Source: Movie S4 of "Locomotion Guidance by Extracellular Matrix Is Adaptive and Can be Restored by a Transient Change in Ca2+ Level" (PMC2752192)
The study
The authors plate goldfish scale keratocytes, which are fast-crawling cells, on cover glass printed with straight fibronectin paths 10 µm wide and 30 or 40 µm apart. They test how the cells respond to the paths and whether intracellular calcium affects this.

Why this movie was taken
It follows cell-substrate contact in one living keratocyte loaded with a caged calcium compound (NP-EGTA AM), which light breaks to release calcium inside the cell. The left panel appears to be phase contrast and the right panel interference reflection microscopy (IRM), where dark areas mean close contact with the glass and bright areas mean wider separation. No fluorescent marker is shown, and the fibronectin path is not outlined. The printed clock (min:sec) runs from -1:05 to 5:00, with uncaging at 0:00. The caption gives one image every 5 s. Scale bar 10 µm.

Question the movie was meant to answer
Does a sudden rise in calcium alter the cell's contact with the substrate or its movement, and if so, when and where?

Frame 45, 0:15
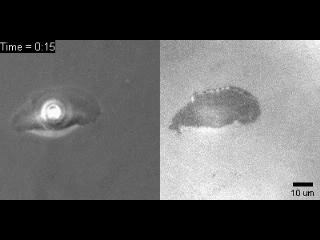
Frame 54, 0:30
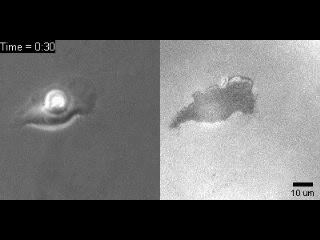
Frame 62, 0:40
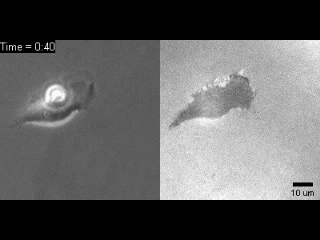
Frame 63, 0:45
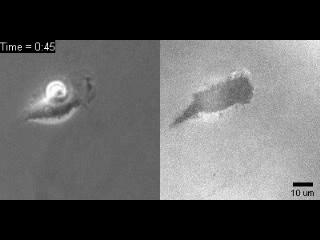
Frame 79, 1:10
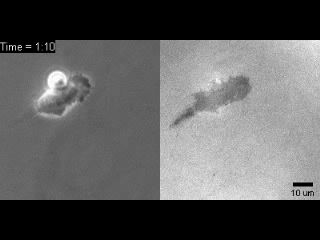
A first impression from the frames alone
The front fails while the body keeps coming, without speeding up, until it overrides its own leading contact margin. Seen: the notes give about 3.5 µm per 10 s for the body at 0:05-0:15, about 3 µm per 10 s at 0:30-0:40 and roughly half that later, while frontal contact nearly stops. By 1:10 the round body sits beyond the front margin of close contact. Inference: a simple contraction pulse predicts a faster body, so loss of front actin assembly or front grip with contraction merely continuing explains the order at least as well. The lack of acceleration could also mean that stronger contraction was spent against the anchored tail.

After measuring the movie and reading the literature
Stalled cell front, with a bright ball overtaking
After calcium release the crawling cell's front stops while its body keeps moving, as the paper already plots, but in this one cell the round object that overtakes the front is a bright ball distinct from a dark cell body that stays over the contact area.

The reader saw something real but followed the wrong object for its most striking part. What is untested comes first: this movie records no actin flow, myosin, force or calcium, and nothing labels the ball, so cause and identity are inferred.

Before calcium release the keratocyte crosses toward a fibronectin path, its front advancing at 17-22 µm/min. After release the left front nearly stops within seconds and the middle slows, whereas the right part goes on at about 20 µm/min until 0:35-0:40. The bright ball moves at the rates the reader gave and passes the contact margin at 0:50-0:55. It slows from 30-34 to 21.5, 18.6 and 10.5 µm/min, but the slowing, and its gain on the front, had begun before the flash.

The ball is probably not the main cell body. From 0:45 a dark ovoid is visible beside it. The ovoid's centre lies within the contact rows at 20 of 20 time points to 2:20, while the ball ends about 10 µm beyond the near path edge. Before 0:45 the two overlap and cannot be separated. Two mock-treated cells have no ball. Whether the true body speeds up is unsettled: some columns quicken, some slow.

The general behaviour repeats in the one other uncaged movie cell: in S2 the front stalls and the body closes the gap from 22 to 15.5 px, while in mock S3 the gap holds at 23-27 px. Overriding repeats in neither S2 nor the Fig 1E cell.

The path may partly set where the front stops, since contact comes to lie mostly on it. I have lowered this: the share on the path was rising before uncaging, and in Fig 1E another cell still extends past its path at 1:15.

The paper already plots the main result. Fig 3C shows a level front, a body at 8.68 then 5.85 µm/min, and rising retrograde flow. Its account, loss of coupling between actin flow and substrate, matches the reader's 'loss of grip'; contraction is not excluded. A review reports that body movement outlasted protrusion under cytochalasin B in 1996.

One small point is left. The 'detachment' arrowhead in Fig 2B at 1:25 points to the zone under the ball, which is brighter than every control disc outside the contact at 7 of 7 sampled times from 1:15. It may mark the ball's overhang. Earlier bright patches along the front are not under the ball, so the paper's wider claim is untouched. Interest is low.

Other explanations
Stronger contraction (about 40% as a contributor): contact area falls from 750 to 334 µm² between 0:05 and 1:30 and the cell rounds up. The right rear edge may quicken (x=75: 12.6±1.1 to 21.0±2.3 µm/min; x=85: 10.8±0.7 to 16.8±1.7) and the dark minimum at x=75 goes from 15.6±1.4 to 18.6±1.6. Against it, the dark minimum at x=65 slows (16.8±1.0 to 12.0±1.9) and the left rear slows (x=40: 20.4±0.7 to 12.0). So 'without speeding up' holds for the ball and is not settled for the body.

Contraction spent against the anchored tail: the left tail stays fixed and the left rear is slowest. Possible; force not measured.

Loss of actin assembly instead of grip: in Fig 3C beads move rearward faster after uncaging, favouring slippage or contraction. S4 cannot decide.

Stage drift or clock artefact: unlikely. The tail tip stays put while ball and front differ, duplicates were removed, and phase and IRM outlines align by eye.

Light damage: mock S3 moves on unchanged; one different cell under different imaging, so moderate evidence.

Ball as the true cell body, rolling or lifting over its front: about 20%. It needs the dark ovoid to be something else.

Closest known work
PMC2752192 (source; opened): nearest. Fig 3C has the same treatment and the same front-body dissociation, plus actin flow. Left over: only the ball passing the front.

PMC12582641 (review; opened): says Anderson et al. 1996 saw keratocyte body translocation continue after cytochalasin B arrested protrusion. Same principle, different trigger; no overriding in the passages read. I searched for the original and did not find it, so it is unread. The list gives Doyle and Lee 2005 (calcium-dependent keratocyte speed and traction), known here by title only.

PMC6050267 (search result, not opened): stress fibre rotation in keratocytes; bears on the rolling-body rival.

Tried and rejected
First IRM segmentation lost the pale central contact; its areas and overlaps were discarded and a fitted background used, whose mask still drops the tail after 2:05. The dark-body centroid of a check jumped to the dark front fold at 1:05, 1:35 and 1:45, so my first report's figures from it, including the track before 0:45, are withdrawn and replaced by a check, whose hand-set window starts at 0:45. The first IRM brightness test had one badly normalised control disc; replaced by many control discs. The -0:15 to -0:05 speed window had too few points. Only frames of S5 and S6 were viewed. Eight searches found no report of a front being overridden after uncaging.

